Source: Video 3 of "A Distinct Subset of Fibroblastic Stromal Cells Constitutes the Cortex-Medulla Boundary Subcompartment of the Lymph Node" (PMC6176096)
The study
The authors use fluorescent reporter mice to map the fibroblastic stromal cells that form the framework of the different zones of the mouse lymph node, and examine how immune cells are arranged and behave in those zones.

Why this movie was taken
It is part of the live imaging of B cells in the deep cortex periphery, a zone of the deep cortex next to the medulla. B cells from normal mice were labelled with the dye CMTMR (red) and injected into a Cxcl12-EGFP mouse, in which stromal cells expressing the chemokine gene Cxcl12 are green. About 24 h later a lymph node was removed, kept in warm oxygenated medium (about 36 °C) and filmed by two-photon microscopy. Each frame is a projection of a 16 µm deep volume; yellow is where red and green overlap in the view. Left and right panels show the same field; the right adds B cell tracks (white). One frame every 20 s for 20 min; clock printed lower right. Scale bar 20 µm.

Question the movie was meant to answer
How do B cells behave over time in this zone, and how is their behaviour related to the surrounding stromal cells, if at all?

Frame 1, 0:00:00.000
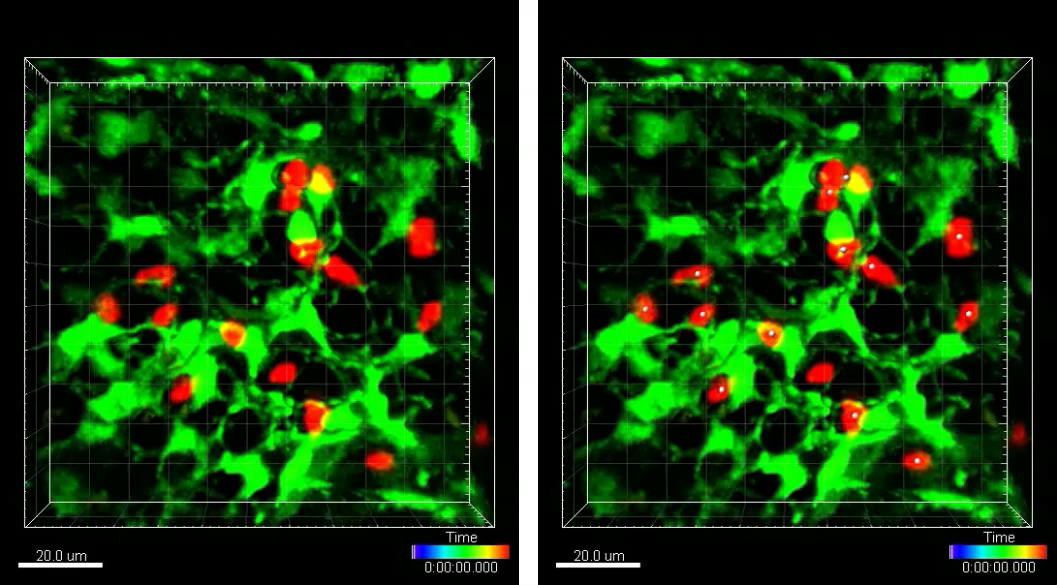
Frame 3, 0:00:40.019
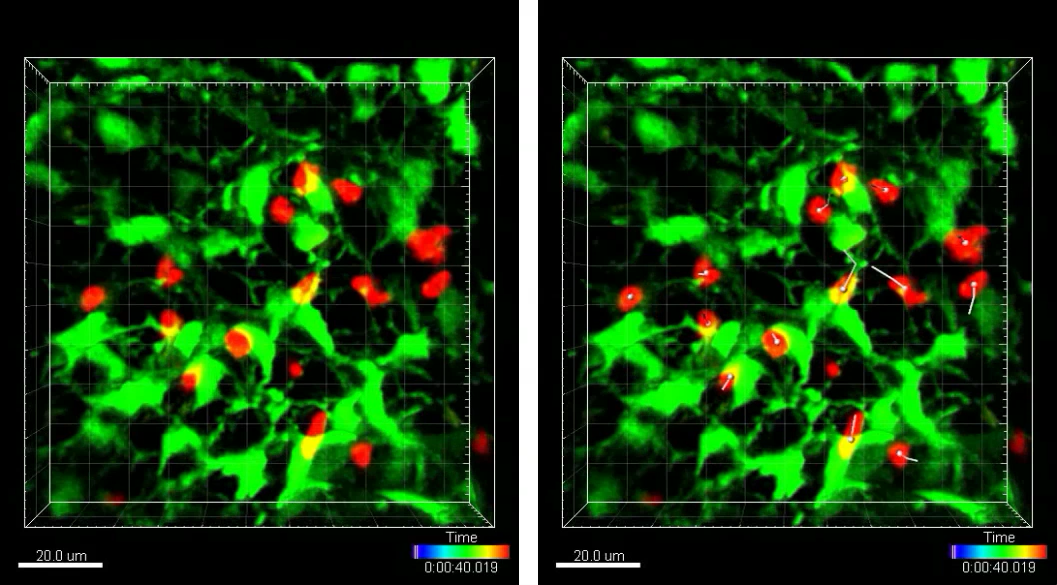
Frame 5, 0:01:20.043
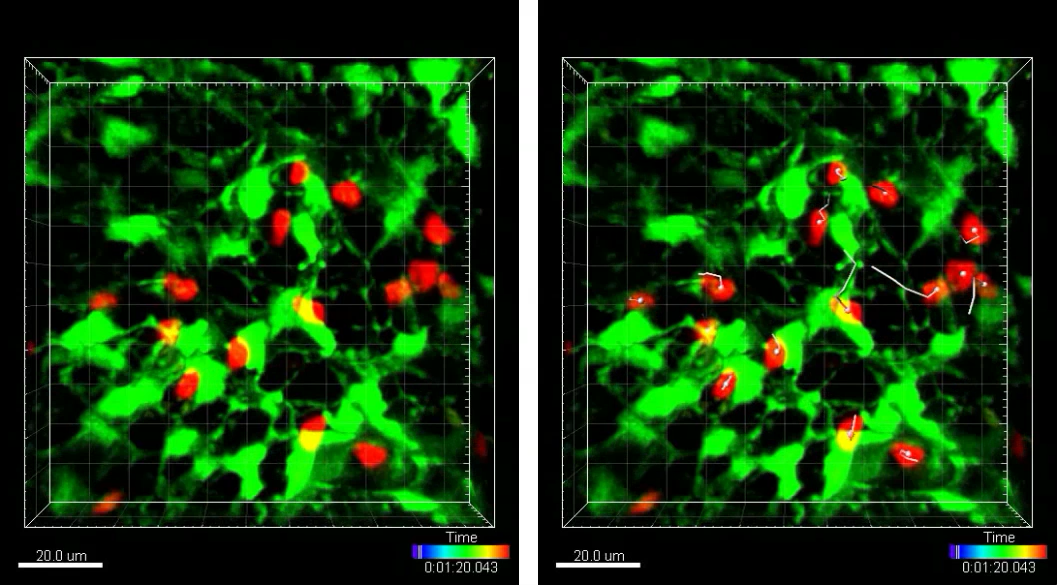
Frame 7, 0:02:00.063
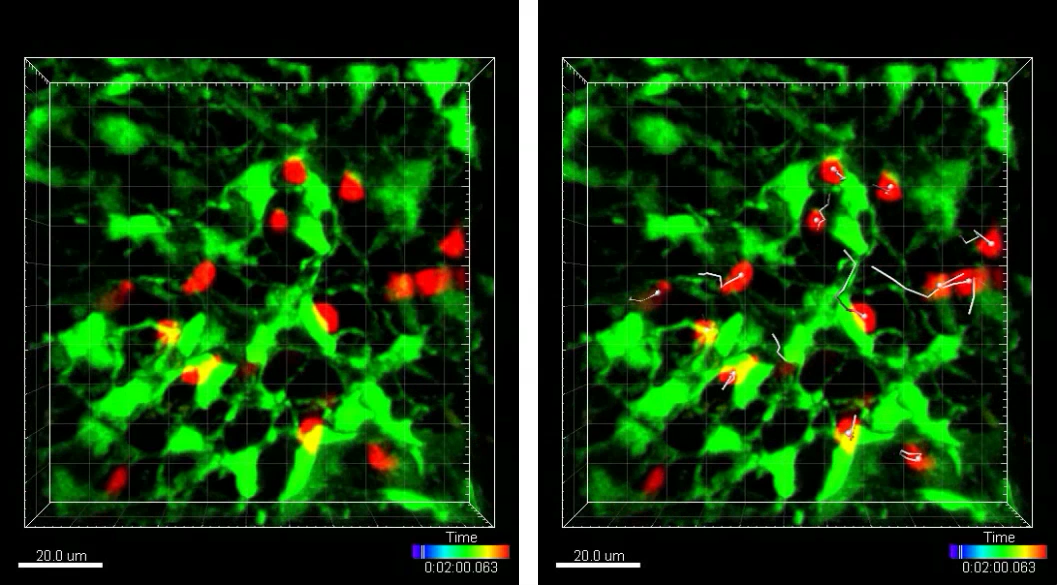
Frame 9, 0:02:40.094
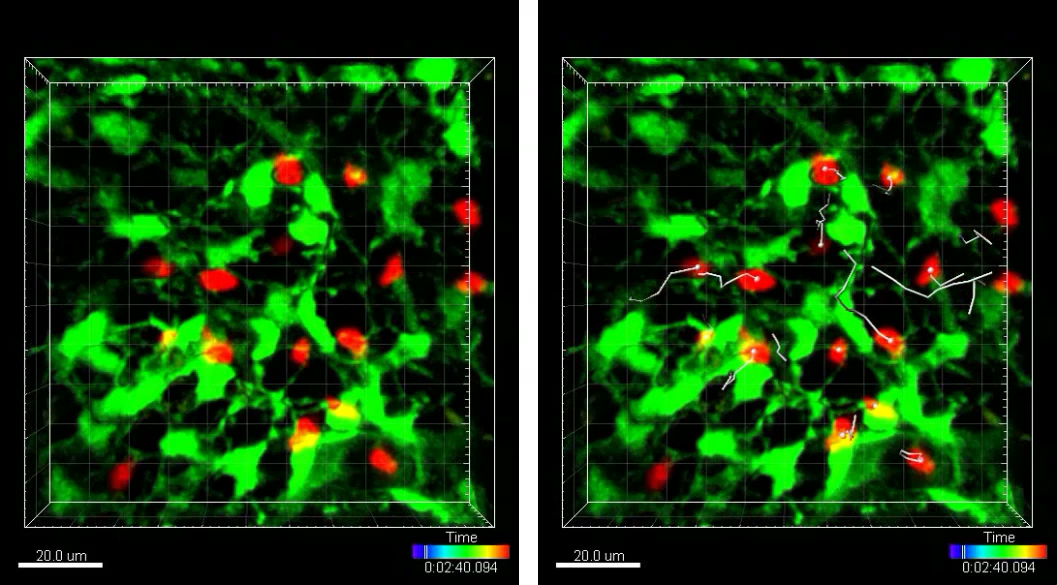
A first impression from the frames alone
One B cell appears to patrol the margin of a vessel-like space for the whole 20 min. Frames: nearly every B cell elsewhere travels, turns over or leaves the volume. A B cell signal stays in or along this one dark space from start to end. It drifts about 15–20 µm outward by about 12 min, then returns close to its starting area. It is dimmer and softer-edged than most cells, and its track is a small scribble. The space is far larger than the mesh pores (roughly 25–30 µm in view) and its outline barely changes. Knowledge: lymphatic sinuses and high endothelial venules in this part of the node form such gaps in the reticular mesh, and lymphocytes can be retained next to them. Inference: the cell may be held at a vessel or sinus wall, for example before exit or just after entry. The notes describe only fragments of its behaviour. A swap between two dim cells during the sampled gaps is possible.

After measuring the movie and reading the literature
One B cell wanders out and comes back
Over 20 minutes a single B cell in a lymph node left a dark pocket past a thin strand of supporting tissue, spent about seven minutes beyond it and came back, and nothing in the movie shows that the pocket is a vessel or that the cell was held there.

The movie cannot test the proposed cause. There is no vessel or sinus label, and the projection hides depth. What can be tested is the track.

One B cell can be followed in 61 of 61 frames, with no step above 4.5 µm and a possible competitor within 10 µm only around frames 43 and 50-52. Drift is under 1 µm. It covers 110 µm, is 20 µm away at 12 minutes, and ends 5 µm from its start. At 5.5 µm/min it is moving, not arrested.

It does not patrol a margin. It begins inside the dark space, passes a thin green strand, is beyond it in frames 27-47, lingers at the strand for most of 48-57, and goes back in. It starts as bright as its neighbours and dims while away, probably through a change of depth. Whether it went through, over or under the strand is unknown.

The space is not clearly a vessel. Other dark regions are as wide. Its dark area changes by over half, and dim green material appears in it twice. Unlabelled lymphocytes would look just as black. The paper's sections place vessels, pericytes and sinuses at or near this boundary, and B cells linger in sheaths around high endothelial venules in published imaging, so a vessel remains possible but unshown.

Is the return unusual? The evidence is mixed. Against a plain reading, it is the only one of 16 tracks to span the movie and the second most confined in four-minute windows; the single more confined track runs through a clump and cannot be verified. A random walk with the cell's own motion is this compact in 7% of runs, or 3% with the paper's mean turning. I had argued that picking a cell that stayed would explain the return, but a 3D simulation shows that staying hardly changes those odds. One stayer among 16 is ordinary; one that also returns so closely is expected in about 0.004-0.22 cells, depending on assumed speed and turning. For a plain reading, the cell's speed and turning lie within the paper's spread, it was chosen after the fact, and 2 of 24 long tracks in Video 1 make a similar return, though with a crude tracker and no stromal label.

The source paper already describes B cells here as slow, turning and following stromal filaments. Ordinary wandering remains the best account (about 0.62), with strand guidance or a vessel wall as untested rivals. What is new is one individual track, of low interest without 3D data and vessel markers.

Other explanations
(a) Held at a vessel or sinus wall (HEV perivascular channel, sinus margin): 0.15; untested. For: second most confined of 16 tracks; a bright CXCL12-EGFP body arches over the space; pericyte-like CXCL12/CCL21 cells surround HEVs and sinuses invade this zone in the paper; B cells in HEV channels crawl at 4.1 µm/min, dwell 30 ± 22 min. Against: no marker; sparse labelling makes unlabelled lymphocytes look as black as a lumen; the cell uses the interior and is beyond the strand for 21 of 61 frames; changing green content; other pores are as wide.
(b) Local guidance or slowing by the thin strand without a vessel: 0.18; untested. For: 9 of 10 frames at the strand during the return (48-57), same passage twice, and a chance walk is only marginally adequate. Against: projection, may pass over or under.
(c) Swap or tracking artefact: 0.05; closest competitor at frame 43.
Tissue drift: excluded (<=0.9 µm).

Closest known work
Nearest, opened: PMC6176096 (source) - same cells, zone and general slow, turning, filament-contacting behaviour. PMC9715433, opened by keyword: intravital B and T cells in HEV perivascular channels, B cells 4.1 µm/min, dwell 30 ± 22 min, fibroblast sheath crossed at hot spots in 1.8 min; its introduction cites T cells trapped within 20 µm of HEVs and B cells flattened along HEVs. Same: a B cell lingering near stroma and passing a preferred place. Differs: vessel identified there and passage is outward; no return found in the passages read. PMC9072412 (abstract only): germinal-centre B cells enter the subcapsular sinus and may return; other cells and place. Cortical-sinus probing by lymphocytes is a memory lead only; searches 21, 22, 33, 34 did not return it. Left as new: one individual out-and-back track at one strand, with no cause shown.

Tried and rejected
Drift (excluded). Swap (no sign). General bleaching as cause of dimming (other cells stay near 240-250 mostly, saturation limits this). Unusual size of the space (rejected). Fixed outline (rejected). My own selection argument for the return (not supported). The one mesh track more confined than this cell (frames 30-51) as a control: it runs through a cluster of touching cells and its identity cannot be verified, so it is withdrawn as a firm control. Depth of crossing from Video 2 (time zero only). Yellow overlap as contact evidence (projection and rendering).

